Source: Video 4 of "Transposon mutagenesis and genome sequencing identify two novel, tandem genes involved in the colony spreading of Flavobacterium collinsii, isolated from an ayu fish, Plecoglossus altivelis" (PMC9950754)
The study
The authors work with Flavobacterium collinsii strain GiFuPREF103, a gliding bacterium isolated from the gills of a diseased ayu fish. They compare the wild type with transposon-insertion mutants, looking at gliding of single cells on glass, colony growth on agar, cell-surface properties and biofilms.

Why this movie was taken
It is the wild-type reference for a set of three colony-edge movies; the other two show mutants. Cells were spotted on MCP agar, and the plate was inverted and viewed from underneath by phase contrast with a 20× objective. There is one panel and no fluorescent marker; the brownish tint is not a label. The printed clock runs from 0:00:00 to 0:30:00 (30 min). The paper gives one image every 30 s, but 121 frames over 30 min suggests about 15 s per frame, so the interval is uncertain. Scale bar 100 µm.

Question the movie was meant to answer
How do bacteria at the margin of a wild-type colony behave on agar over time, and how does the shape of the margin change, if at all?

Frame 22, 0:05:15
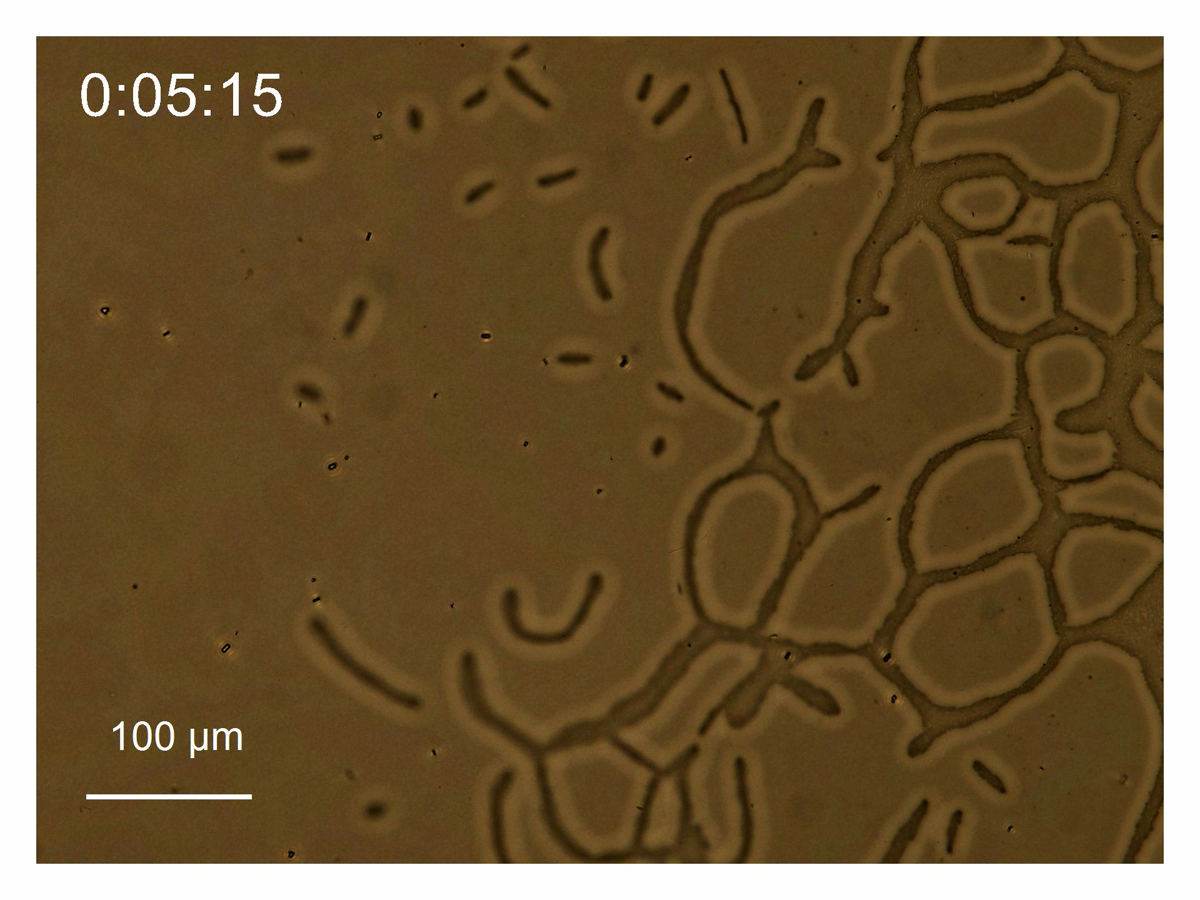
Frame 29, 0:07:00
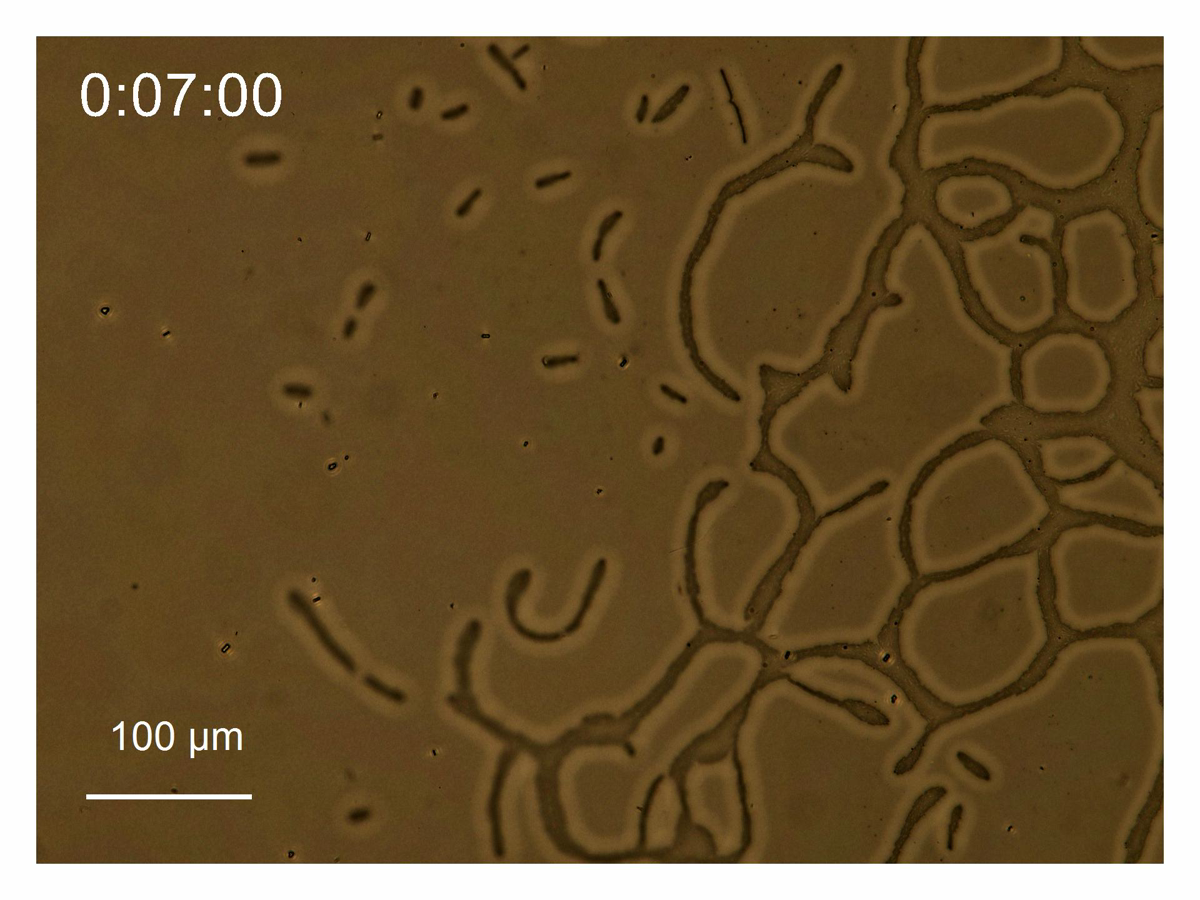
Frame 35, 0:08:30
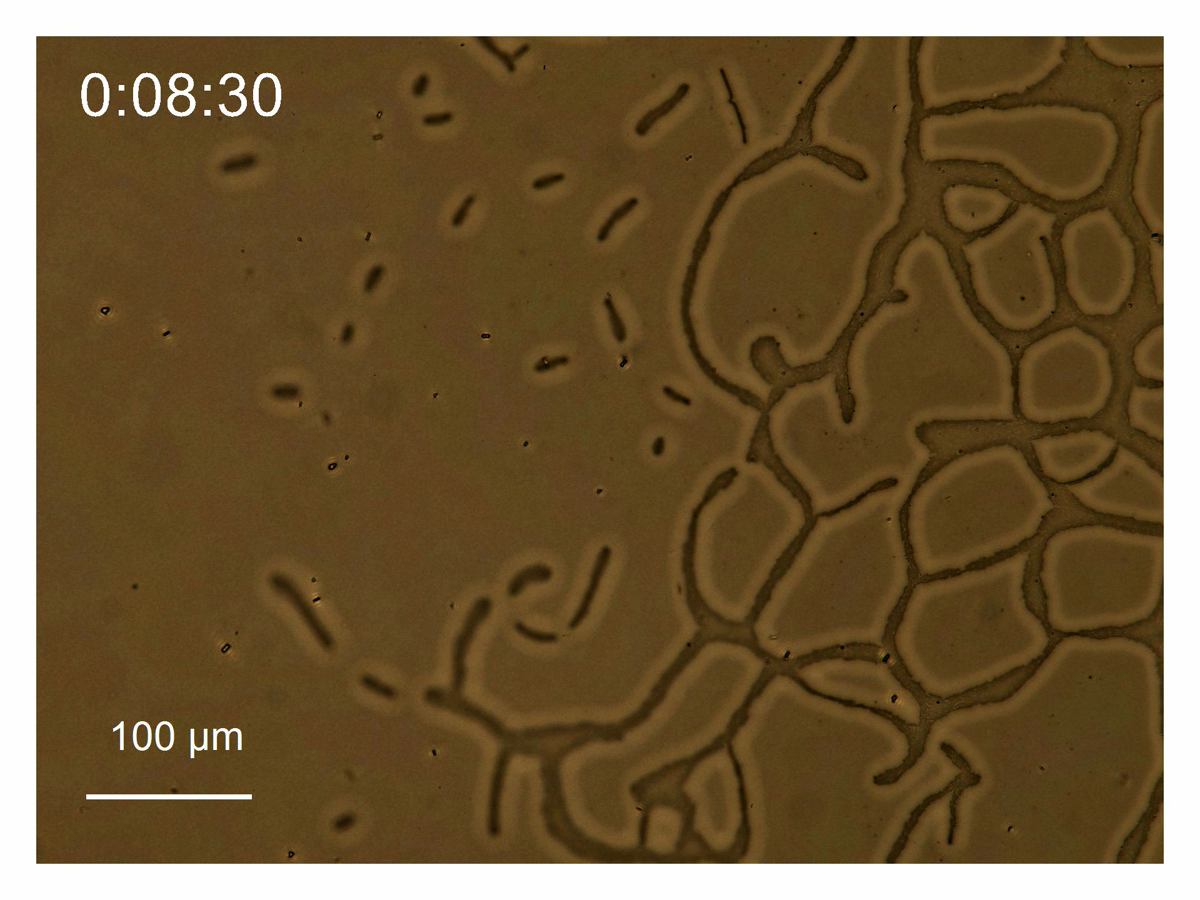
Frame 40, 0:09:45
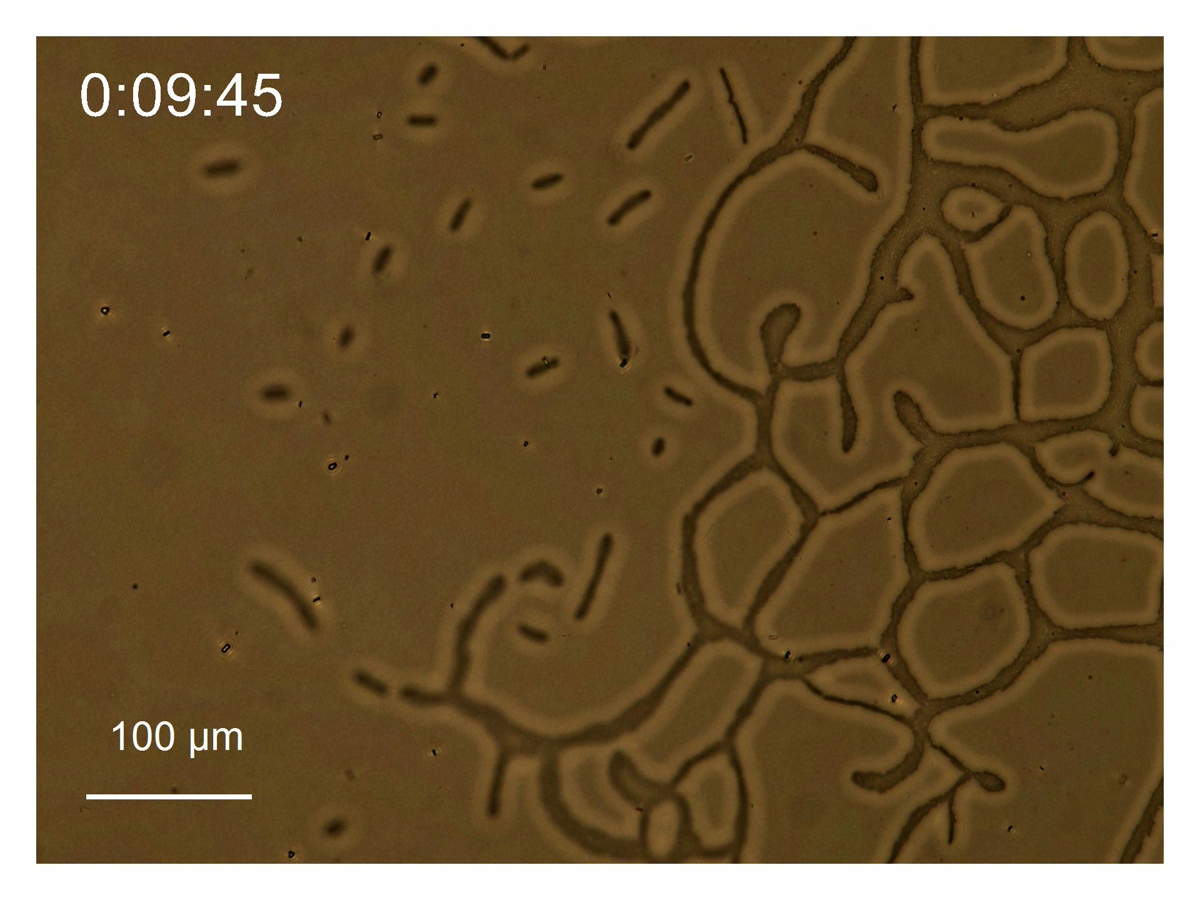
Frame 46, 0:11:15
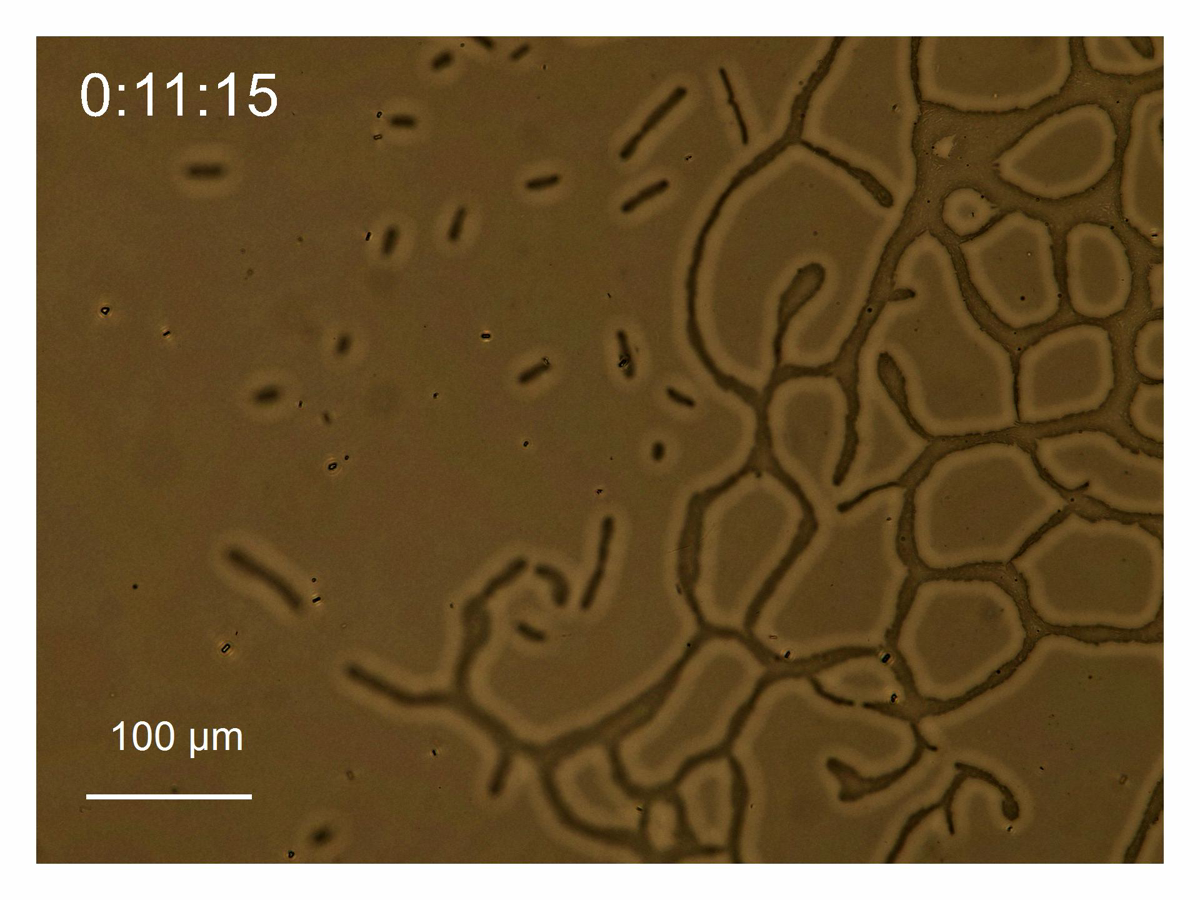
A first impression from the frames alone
Advancing heads mostly bend the same way, suggesting chiral collective gliding. Most free heads whose direction of travel can be read turn clockwise as displayed. The hooked strand's head curls this way around frames 16-29. The hooked branch of the lower trunk does so around frames 35-46. The outermost arm turns from outward to along the margin around frames 52-72. The leading strand makes the same turn by about frame 106, and the long outer arm bends over and down onto its node over frames 86-106. The second strand's head and the outer-loop spur bend the same way at the end. The notes record several of these turns separately but not a shared handedness. There are exceptions: the hooked arm at the start and one interior finger around frames 90-106 seem to bend the other way. Helical adhesin movement in gliding relatives gives a plausible source of chirality, but the link is inferred. The true sense is unknown because the plate was viewed from underneath and mirroring was not checked.

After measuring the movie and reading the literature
Gliding strand tips mostly turn one way
In one 30-minute movie of one wild-type Flavobacterium colony edge, 24 of 39 tracked advancing tips of larger strands and arms turned clockwise on screen, 4 turned counterclockwise and 11 stayed nearly straight; whether this is a general handedness is untested.

The tests that would settle this finding are missing. The paper has one wild-type F. collinsii edge, a mirrored-image control timed out, and the mutants move too little: no FTN25 end advances over 30 px, and of four FTN26 ends one turns clockwise and three counterclockwise. What follows concerns one field.

Bacteria at this edge glide together in strands, and the first reader saw most advancing heads bend clockwise. Curled heads catch the eye, so I tracked every free end automatically. The field does not drift.

A clockwise excess is present. On larger bodies, 24 of 39 advancing ends turn clockwise, 4 counterclockwise and 11 stay nearly straight; for all 46 ends it is 26 to 8. Removing the three most striking heads, with a slightly higher size cutoff, leaves 18 to 4. But the outer margin, where the reader mostly looked, gives only 5 to 2 (p=0.45); the interior gives 16 to 2. A stricter travel cutoff gives 23 to 14 by sign (p=0.19), and turns beyond 45 degrees are 9 to 6. Most named cases hold, but some share a body or a track, the stalked club soon straightens, and the late trunk club was not measured.

A shared outside cue should make the sign depend on starting direction. It did not detectably: clockwise leads in all four quadrants and the heading terms are not significant (intercept 31.7 +/- 8.7 degrees). This favours a handed process over a common cue, but a chance layout of one network, with ends that are not independent, remains a serious rival.

The bias is not shared by everything that glides here. Small detached rafts rotate 5 clockwise and 10 counterclockwise, not different from even. Isolated bodies as wholes rotate 23 to 24, and the longer ones 8 to 8. The size cutoff was chosen after inspection.

The seen part is therefore a clockwise excess of tip turns in this movie. Chirality of gliding as the cause, the role of helical adhesins and the true sense are untested. The plate was inverted and viewed from underneath; camera flips are unknown.

The source passages and Figure 4 describe clusters leaving the edge and do not mention handedness; the supplementary table file was not opened. The nearest paper opened reports one windmill-like structure rotating counterclockwise in F. johnsoniae; single-cell rolling with one handedness is also published. What is left as new is the count. The next step is several wild-type edges of known orientation, with the cutoffs fixed beforehand.

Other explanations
1. Chance or pseudo-replication within one field, including a network layout that happens to be handed. For: shared tracks and trunks, weak margin count, weakening under stricter cutoffs. Against: leave-out and block bootstrap. About 30%. Needs more wild-type edges; cannot be run.
2. Common external cue (airflow, tilt, grain, attraction to the colony). Predicts sign depending on starting heading. Against: heading terms t=-0.45 and -0.69, CW leading in four quadrants, though 8-12 ends per quadrant give little power. About 8%.
3. Tracking artefact. Mirror control not obtained; path and tangent turns disagree for a few ends. Against: the same pipeline reports CW, CCW and straight tracks and a 5/10 raft count. About 7%.
4. Single-cell chirality passed directly up to groups: not supported by the raft count (5/10), not excluded, as n is small. This is a sub-question of the preferred reading.
5. Image mirroring would reverse the sense, not remove the bias.

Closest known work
Nearest: PMC7807042 (opened, passages): in a spreading F. johnsoniae colony one windmill-like structure appeared to rotate counterclockwise. Same: rotating collective motion of a related glider. Differs: other species, one structure inside a colony, no statistics. Left as new: a count of signed turns of strand tips in F. collinsii, in one field.
PMC9870892 (opened, passages): F. johnsoniae cells roll counterclockwise seen from behind, left-handed SprB path; it notes a report of right-handed movement. Single cells, not group turning.
PMC12239597 (opened, passages): type 9 motor rotates mainly CCW and reverses in a GldJ mutant that does not swarm. No group handedness in the passages read.
PMC7918930 (opened, passages): F. johnsoniae clusters leading branch tips, followers using their tracks; no handedness found.
PMC8481357 (opened, passages): motile microcolonies, pinwheel base cells; rotation neglected in the model.
Lead from memory only, not found by search: a 2021 J Bacteriol report on rotating vortices in gliding Flavobacterium, which could cover the general phenomenon.

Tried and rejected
Drift: none. Universal chirality of all isolated bodies: rejected, 23 CW/24 CCW, long ones 8/8. Retreating ends >=500 px: 13 CW/4 CCW, expected if tails follow curved paths, so not independent support; >=700 px 9/3, p=0.15. Common-direction cue: not supported. Mutants: too little motion. Mirror control and full mutant rerun: timed out.

